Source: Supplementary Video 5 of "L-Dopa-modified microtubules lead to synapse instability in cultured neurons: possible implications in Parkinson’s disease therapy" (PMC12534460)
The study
L-Dopa, the main Parkinson's disease drug, can be added to the end of α-tubulin in place of tyrosine. The authors use cultured mouse hippocampal neurons and purified proteins to test what this does to microtubules, dendritic spines and synapses.

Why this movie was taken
It is the "before" recording of a before/after pair, in which the same imaging field is filmed before and 1 h after L-Dopa so that individual spines can be followed. It shows a dendritic segment of a wild-type neuron, 18 days in culture, not yet given L-Dopa. LifeAct-RFP (magenta) labels actin, which is enriched in dendritic spines; EB3-YFP labels the plus ends of growing microtubules. Upper panel: both markers, EB3 in green. Lower panel: EB3 alone, in gray. Spinning-disk confocal, maximum projection of 4 planes 0.7 µm apart, one frame every 5 s for 5 min; clock printed in minutes:seconds. Scale bar 5 µm. Arrowheads were added by the authors.

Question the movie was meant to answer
Before treatment, where do growing microtubule ends go in the dendrite, and how do they relate to individual spines?

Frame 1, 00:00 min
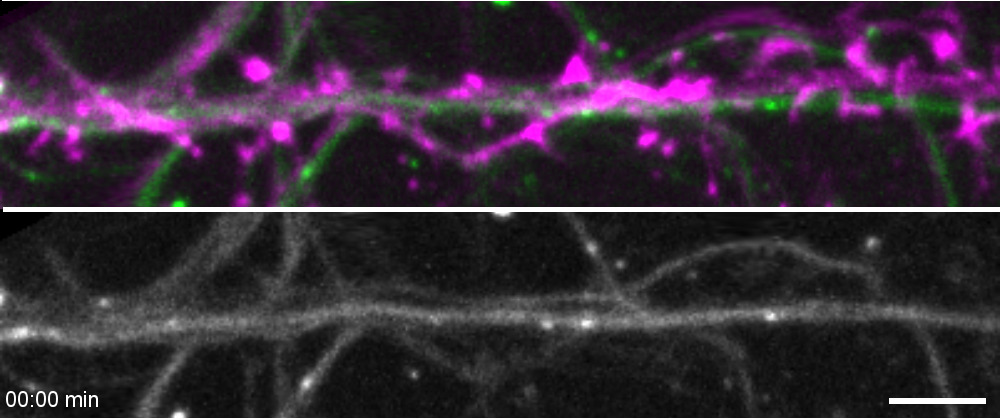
This dendrite of a mature hippocampal neuron keeps two cytoskeletons largely apart: microtubules run along the shaft as tracks for transport, while actin builds the spines, the small protrusions that typically receive excitatory synapses. LifeAct-RFP accordingly concentrates in rounded heads beside the shaft, with additional actin-rich patches along the shaft itself. EB3 recognises the stabilising cap at a growing plus end and falls off when growth stops, so each comet marks a microtubule that is polymerising. In other work on hippocampal neurons, comets travel both ways in dendrites, because microtubule polarity is mixed, and a few briefly turn into spines, an entry linked to synaptic activity and spine actin.

In this untreated state, a few compact EB3 spots stand out along the shaft against a diffuse signal, probably unbound EB3 plus weak lattice binding. Only a small fraction of the microtubules is therefore likely to be growing at this instant. Other spots lie in thin crossing neurites, some with little LifeAct signal, perhaps axons. I see no clear comet inside a spine head, but one projected frame cannot show direction or exclude brief entries. The recording will set each spine's baseline before L-Dopa, whose incorporation at the α-tubulin tail could alter how plus ends behave near spines.

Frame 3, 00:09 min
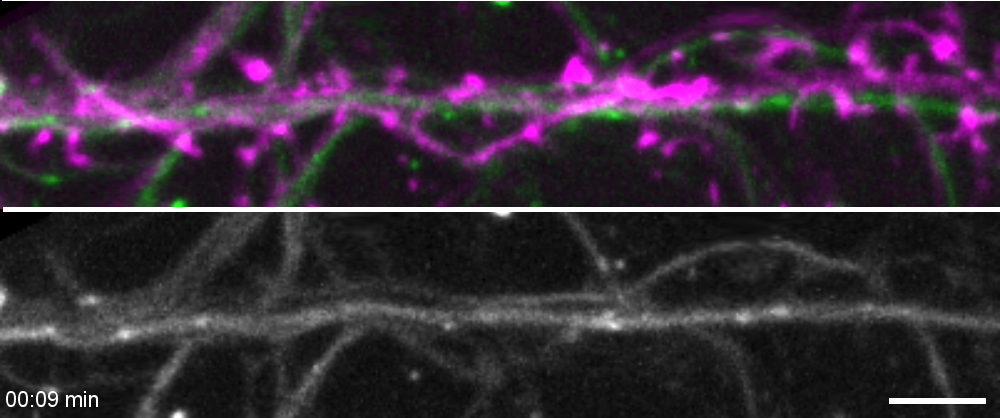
Several microtubules are polymerising along the shaft, their EB3-marked ends advancing about 1–1.5 µm in 9 s, or roughly 0.1–0.2 µm/s. Most of the comets I can follow run one way, away from the branched end, including one beneath the large actin-rich patch. Beyond that patch another comet grows the opposite way just as fast, about 0.15 µm/s, and a slower spot in the side process near the branched end also moves against the majority. That fits mixed microtubule polarity in dendrites, though overlapping neurites leave the origin of the slower spot uncertain. In one crossing neurite a comet moves away from the shaft and is then lost, either because growth stopped or because it left the field. The bright spot beside an actin-rich protrusion near the opposite end vanishes within about 4 s, so its cap dissolved or it left the imaged planes.

No comet clearly turns into a spine. Spine actin is changing independently: one rounded head below the shaft shrinks in LifeAct signal without an evident EB3 visit, probably through rapid filament turnover or reshaping, though a small focus shift could contribute. Most neighbouring heads persist.

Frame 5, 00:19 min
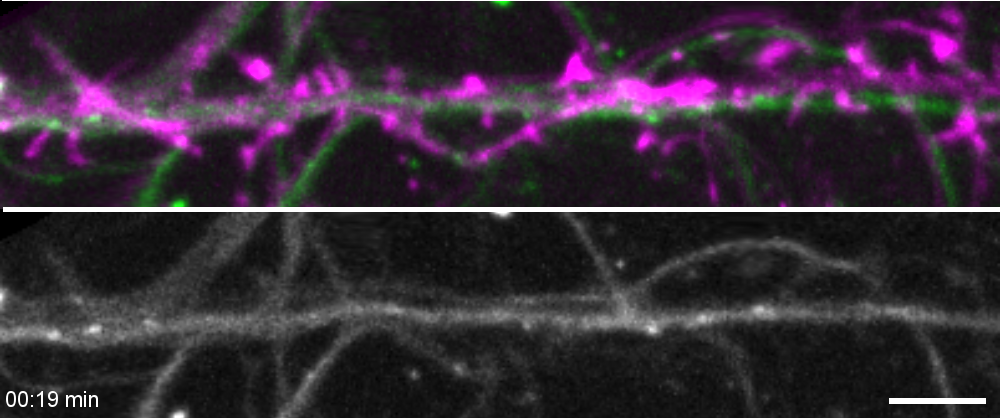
Microtubules in this shaft are growing in opposite directions side by side, which is stronger support for mixed dendritic polarity than before. The comet beneath the large actin-rich patch runs on for about 2 µm in 10 s (about 0.2 µm/s), while two others just beyond it grow back toward it, one equally fast and one about half that. The different speeds may reflect local tubulin supply or regulators at each tip.

Near the branched end, several comets move in the same direction as the one under the patch. One reaches the base of an actin-rich protrusion and continues along the shaft without turning in, so passing a spine neck is not enough for entry. An EB3 spot at the base of a thin side process fades, probably because its cap was lost, though it could have left the imaged planes.

Meanwhile one rounded protrusion there becomes rod-like and its neighbour's head dims. Comets pass nearby, but rapid actin turnover could explain this without any microtubule entry, which I still do not see.

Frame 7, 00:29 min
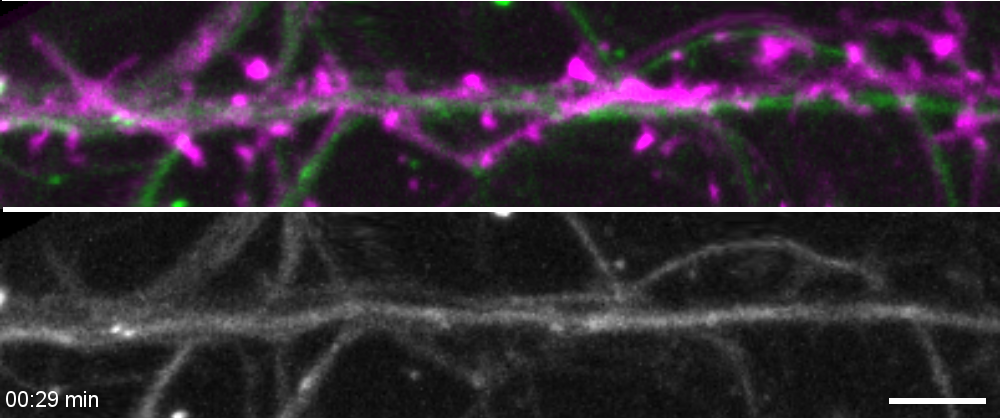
Microtubule growth here comes in short bouts that differ between neighbours. The comet under the large actin-rich patch is gone within 5 s of its steady run, its cap lost or out of the imaged planes, while another, on the branched-end side, approaches the patch steadily for about 1.6 µm in 10 s. Beyond the patch, one comet grows the opposite way before it becomes too faint to follow. Near the branched end two comets now sit side by side; their tracks cannot be matched securely.

In a thin LifeAct-positive process, a microtubule grows away from the shaft at about 0.12 µm/s to an actin-rich bend. This shows growth into a side process, perhaps a crossing neurite rather than a spine.

Meanwhile, a small actin head brightens beside the shaft within 5 s and persists, and a nearby protrusion lengthens and thickens. Neither shows a comet entering it, so local actin assembly is the likelier cause, although movement into focus could explain the new head.

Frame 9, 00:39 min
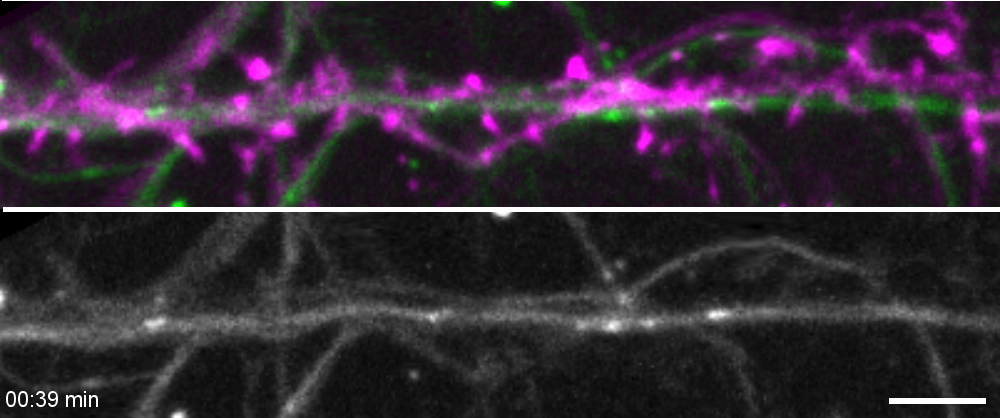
Microtubules beneath the large actin-rich patch are now growing toward one another. At least two comets there extend away from the branched end at roughly 0.15–0.2 µm/s, while one beyond the patch brightens and grows about 1.2 µm toward them in 5 s. The faster tip again suggests local differences in growth conditions. The paired comets near the branched end merge into one elongated spot that moves on for about 1.6 µm in 10 s, so these tips probably grow in parallel along a shared bundle.

Two crossing neurites carry steady comets at about 0.18 µm/s, while the comet that reached the actin-rich bend fades there, suggesting its growth ended or it left the imaged planes.

Beyond the patch, a thin LifeAct-positive protrusion appears beside the shaft within 5 s and strengthens, without detectable EB3 inside. Actin polymerisation probably drives it, though it may have moved into focus. I still see no clear spine entry.

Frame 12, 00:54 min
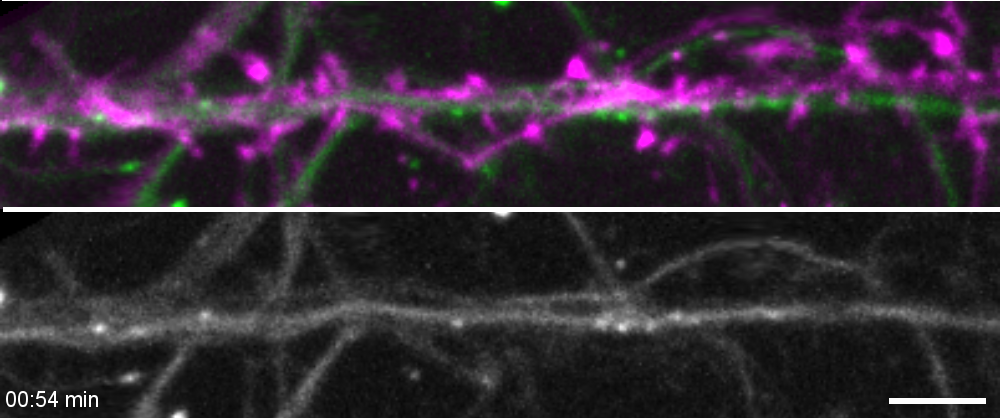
Microtubules from both directions polymerise past one another beneath and beyond the large actin-rich patch. Two EB3 comets beyond it advance toward it at about 0.12–0.14 µm/s; the nearer meets an oncoming comet at about 00:49, and the spots can no longer be securely told apart. Such overlap suggests that opposing tips share the same bundle without evidently blocking each other.

Near the branched end, the merged tips advance about 2.6 µm in 15 s but dim, probably because one lost its cap. They pass a rod-like protrusion without turning in, while its actin shortens, so this shrinkage needs no microtubule entry. A new comet appears nearby within 5 s, through rescue, nucleation or entry into focus.

EB3 reappears at the actin-rich bend and then moves slightly beyond it, so the bend need not be an endpoint for growth. One spine-like head beside the shaft loses LifeAct signal while another strengthens, again without visible EB3 entry.

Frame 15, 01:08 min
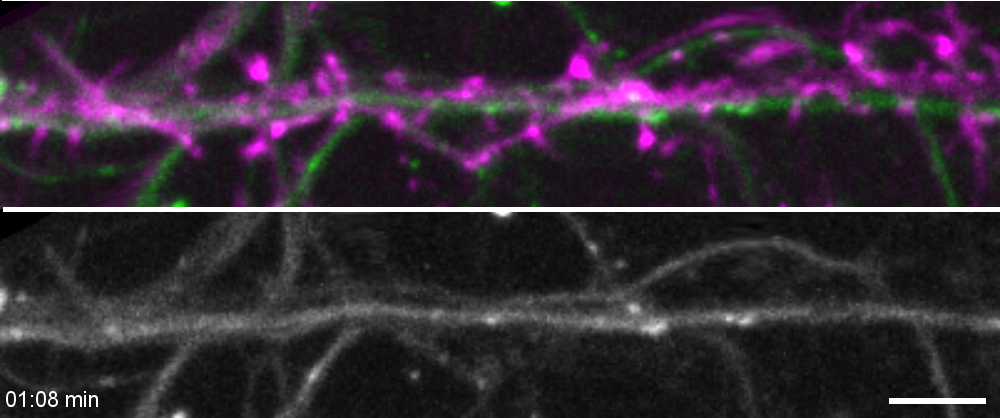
Microtubules beneath the large actin-rich patch are now growing right past a spine base. One EB3 comet advances about 1.9 µm in 10 s (0.19 µm/s) away from the branched end, crosses the base of the spine below the patch at about 01:03, and lies just beyond the neck at 01:08, with no EB3 visible in the head. LifeAct had already strengthened in that neck by 00:59, so neck actin probably reorganised before the tip arrived; actin enrichment there did not suffice to capture it.

Farther along, opposing comets converge at about 0.2 and 0.09 µm/s, to within 1 µm. A slower comet heads steadily toward the patch at 0.12 µm/s. An EB3 spot also appears within the patch, either on a shaft microtubule or in the neurite crossing there.

Near the branched end, the merged tips become too faint to follow, suggesting their growth ended or they left the imaged planes. The actin patch there also dims, while the large patch becomes more compact, consistent with local filament turnover.

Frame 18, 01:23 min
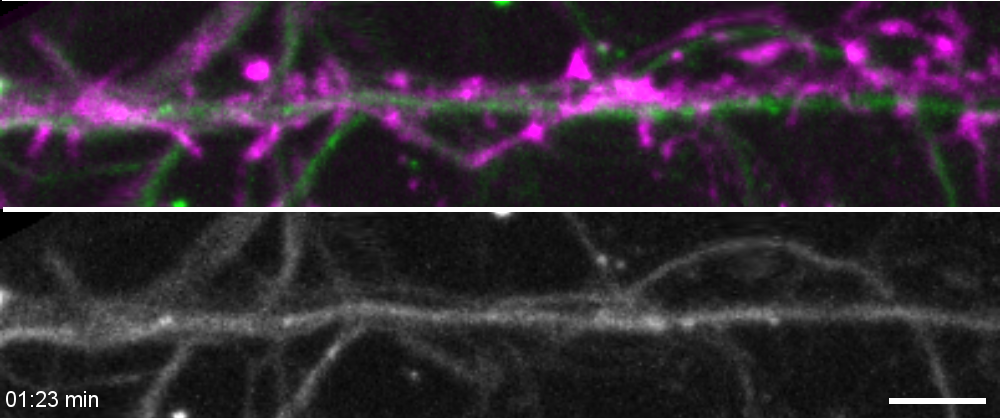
Opposing microtubules appear to grow through the same stretch of shaft without stopping each other. The comets converging beyond the large actin-rich patch overlap at 01:13, then lie about 2 µm apart at 01:18. The one heading away from the branched end continues at 0.12 µm/s, although exchange of identities at the overlap cannot be excluded.

The comet beside the spine neck below the patch fades within 5 s, without EB3 appearing in the head. That spine then loses its rounded actin head and becomes thin. Timing alone cannot link this to the tip's visit; actin redistribution or a shift in focus would suffice. The comet advancing toward the patch runs at about 0.16 µm/s until 01:18, then disappears.

Nearer the branched end, two adjoining actin heads fuse into one rod by 01:18, before a comet becomes distinct near its base at 01:23. This remodelling therefore precedes any clear EB3 signal there. Another comet follows along the shaft at 0.16–0.18 µm/s, and I still see no spine entry.

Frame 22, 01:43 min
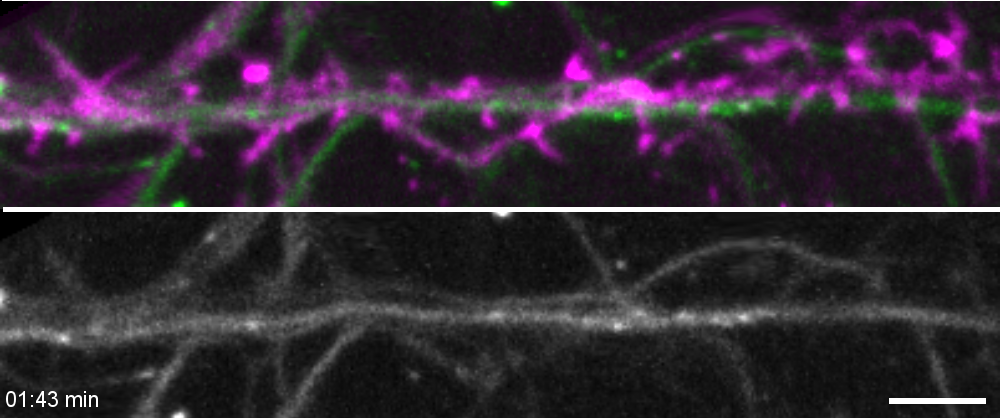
Microtubules are growing past spines rather than into them. Near the branched end, an EB3 comet travels along the edge of the shaft at about 0.2 µm/s, overlaps the actin-rich base of one spine at 01:38, and is already approaching the next by 01:43. Even a tip in apparent contact with spine-base actin is therefore not necessarily captured, although projection could exaggerate that contact.

Another tip grows the opposite way, back toward the branched end, at about 0.1 µm/s. It passes the base of the actin rod formed by fusion at about 01:28 without detectable EB3 in the rod, and the rod persists with little change in LifeAct. A neighbouring protrusion nearer the branched end instead loses most of its LifeAct signal between 01:18 and 01:38, leaving a small, faint head; local actin disassembly would suffice, although a focus shift could contribute. Across the shaft, another head rounds up and brightens, and a thin actin protrusion becomes more distinct.

In the nearby thick branch, a microtubule grows toward the shaft at roughly 0.12 µm/s. In the thin bent process, an EB3 spot again reaches the actin-rich bend, at 01:33, then is lost by 01:38. The bend may favour the end of growth without being an absolute barrier.

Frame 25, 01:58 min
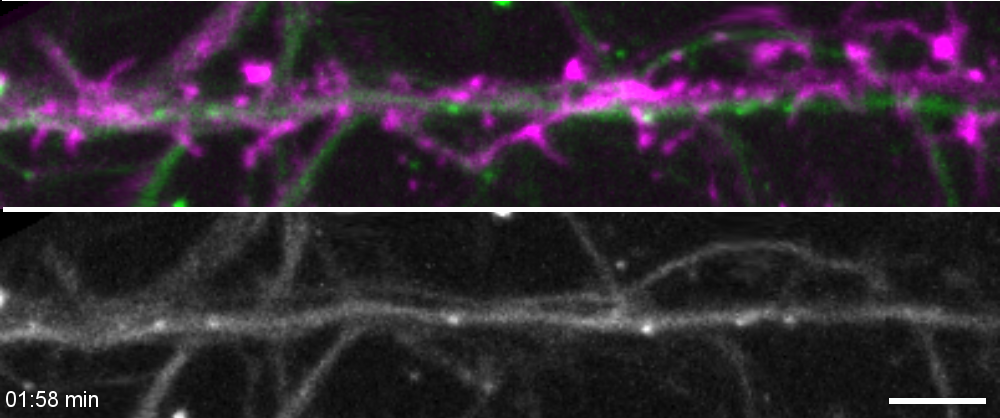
A microtubule tip has now reached the neck of the spine below the large actin-rich patch, the best candidate for spine entry so far. A comet under the patch appears near that base at 01:53, and by 01:58 a bright EB3 spot lies at the shaft's edge, overlapping neck actin. It has not reached the head. Several comets crowd there, so its track is uncertain, and a tip skirting the base in projection would look similar.

Near the branched end, the comet approaching the next spine passes its base at 01:48 and fades by 01:53, with no EB3 in the head. In the same stretch, opposing tips grow toward each other at about 0.15 and 0.13 µm/s, to within 3 µm. Another advances toward the large patch at 0.11 µm/s.

The branched-end actin patch spreads along the shaft, suggesting redistribution or new local assembly, while its neighbouring protrusions largely persist. In the thick branch, the shaft-directed comet dims, so that growth has probably ended or left focus.

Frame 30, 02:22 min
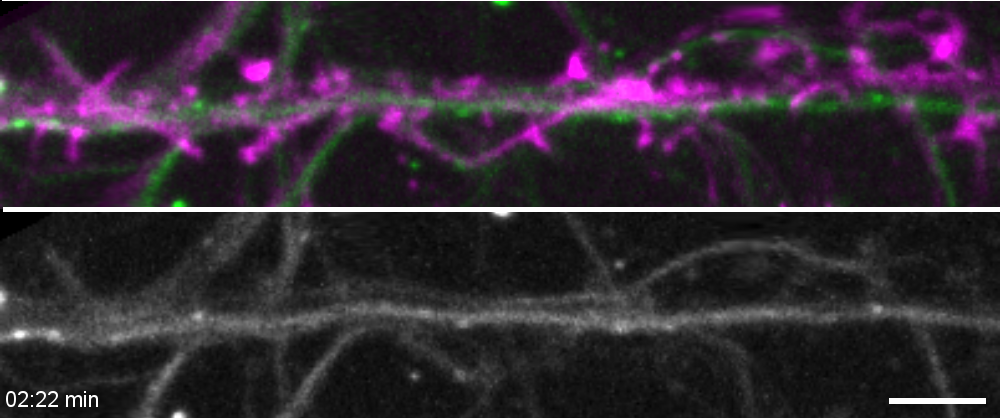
Opposing microtubules near the branched end grow straight past each other. Their EB3 comets close to about 1 µm at 02:02, overlap at 02:07, and then separate to about 1 µm at 02:12, 2.4 µm at 02:17 and more than 4 µm by 02:22. The one heading toward the branched end keeps about 0.2 µm/s, whereas the other seems to pause for roughly 10 s at the overlap before resuming at 0.11–0.16 µm/s. They emerge at different depths across the shaft's width, which suggests separate tracks within it; an exchange of identities at the overlap is possible but would need both tips to reverse, which a growing plus end cannot do. Neither tip enters a spine.

The microtubule at the neck of the spine below the large actin-rich patch did not enter the head. By 02:02 the likeliest match for its EB3 comet lies about 0.8 µm farther along the shaft, and it is lost by 02:07. The spine candidate is better read as a tip skirting the base.

In the neurite crossing the patch, a microtubule grows at about 0.22 µm/s toward the shaft and overlaps the patch at 02:12, then is lost. The EB3 spot seen within the patch earlier could therefore have been in this neurite. In the thick branch another tip grows shaftward at about 0.1 µm/s.

The actin protrusion that had dispersed regains a rod-like shape without visible EB3, consistent with local reassembly.

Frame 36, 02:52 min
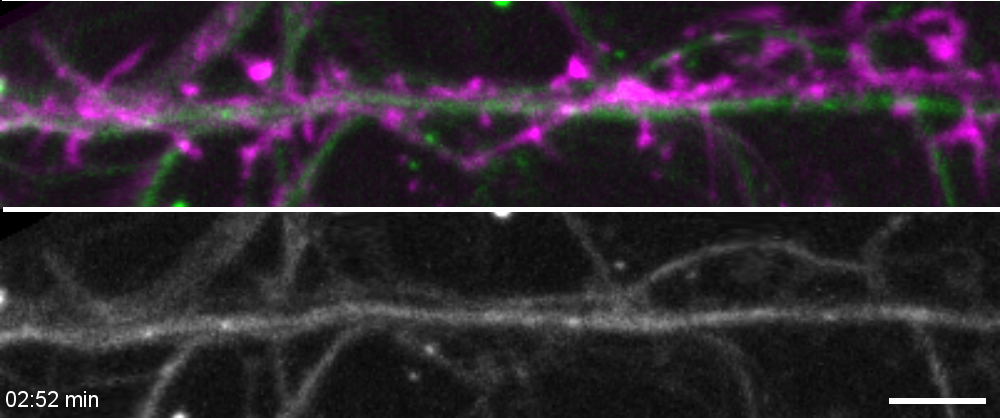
Microtubules continue to elongate past spines instead of entering them, and one sustained run shows how persistent growth can be here. Near the branched end, an EB3 comet crosses a spine base at about 02:27 and can be followed for nearly 5 µm in 30 s (about 0.16 µm/s), flickering in brightness. Beneath the large actin-rich patch, another passes the spine neck at about 0.17 µm/s, with no EB3 in the head. A bright EB3 spot lies beside the triangular spine's base only at 02:42; it may belong to the thin neurite there. Farther along, a tip grows toward the patch at 0.12 µm/s, maintaining two-way growth.

At the far end, a microtubule grows away from the shaft at about 0.09 µm/s into a thin process within the actin-rich loop, probably a neurite rather than a spine.

Near the branched end, a filopodium-like protrusion lengthens by about 1 µm, unevenly and without visible EB3, consistent with actin-driven extension. The rod formed by fusion now thins and its link to the shaft breaks into weaker pieces, whereas the protrusion that had re-formed nearer the branched end keeps its LifeAct signal.

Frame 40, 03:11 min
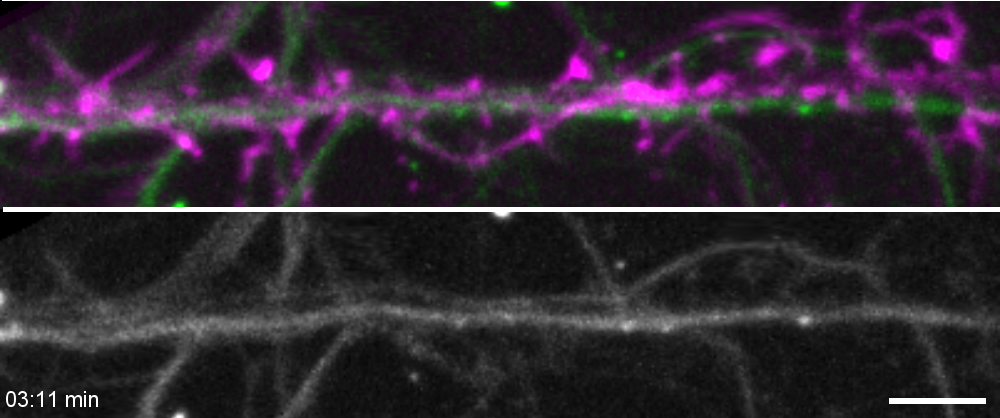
Microtubules beneath the large actin-rich patch are now growing one behind another, so this stretch of shaft serves several tips in succession. One EB3 comet heading away from the branched end can be followed from 02:52 to 03:11 at about 0.15 µm/s, with another trailing it. A third, just ahead, passes the neck of the spine below the patch between 03:01 and 03:06, again with no EB3 in the head.

Beyond the patch, an oncoming tip advances at 0.14 µm/s and is lost at 03:06. A bright spot at the same place at 03:11 suggests rescue, a new tip or return to focus.

Near the branched end, the tip of the long run carries on: its comet brightens beside a spine base at 03:01, creeps only about 0.25 µm in the next 5 s and is faint by 03:11, after about 7 µm of growth since 02:22. That spine's actin becomes brighter and rod-like as the tip passes, but no EB3 enters it, so a link is only possible. A neighbouring small head dims while the branched-end actin patch condenses, consistent with local turnover.

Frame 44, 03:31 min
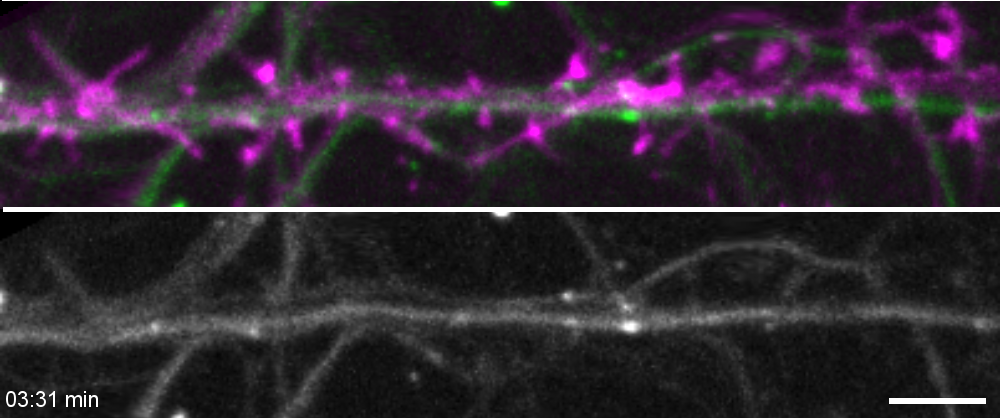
Microtubules beneath the large actin-rich patch keep growing in file past the spine below it. One EB3 comet crosses that neck between 03:16 and 03:21 at about 0.15 µm/s. Another follows for roughly 2 µm in 15 s and is just short of the neck, especially bright, by 03:31. No EB3 enters the head, although it elongates and brightens.

Beyond the patch, an oncoming tip slows from about 0.14 to 0.03 µm/s as its comet dims, as expected for a shrinking cap, so some losses here probably reflect growth really ending rather than defocus.

A bright tip now runs along the shaft's edge past the triangular spine's base toward the branched end, at about 0.11 µm/s, without turning in. This supports reading the 02:42 spot as a passing microtubule, perhaps in the adjacent thin neurite.

Near the branched end, the long-running tip brightens again and grows on, so what looks like one plus end has now covered about 10 µm in 70 s, with dim spells that need not have been arrests. A rod-like protrusion ahead of it condenses into a compact head before the comet reaches its base, so local actin remodelling suffices. The patch's far end also thickens into an upright arm.

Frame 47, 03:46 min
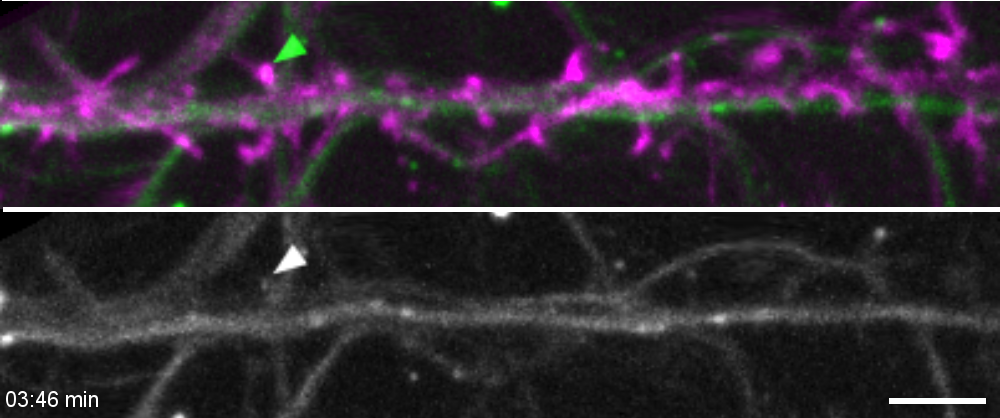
A growing microtubule may be entering a spine, the first credible candidate so far, but the shaft comet at that spine's base is not the one going in. Near the branched end, the long-running EB3 comet lies at the base of a round-headed spine at 03:36, where the authors' arrowheads begin, then continues along the shaft by about 2 µm in the next 10 s, past the spine. It has now grown nearly 15 µm in about 90 s. The EB3 in the neck at 03:41 is no brighter than the standing signal of the crossing neurite's foot there; only at 03:46 does a small distinct spot appear, at the edge of the actin head nearer the thick branch. A different tip, from the shaft or from the crossing neurite, must have produced it, and its path in is not resolved.

The actin head was already remodelling: since about 02:47 its LifeAct-bright area has shrunk by roughly a third and it has been drawn about 0.4 µm toward the shaft while its neck strengthened. An established spine therefore changed before any EB3 was visible in it. Elsewhere, drebrin and other spine-actin partners of EB3 have been linked to such entries; a similar capture is only a guess here.

Most growth still bypasses spines: a second comet behind the long-running one advances at about 0.15 µm/s. EB3 recurs beside the triangular spine's base at 03:41, then disappears without reaching its head.

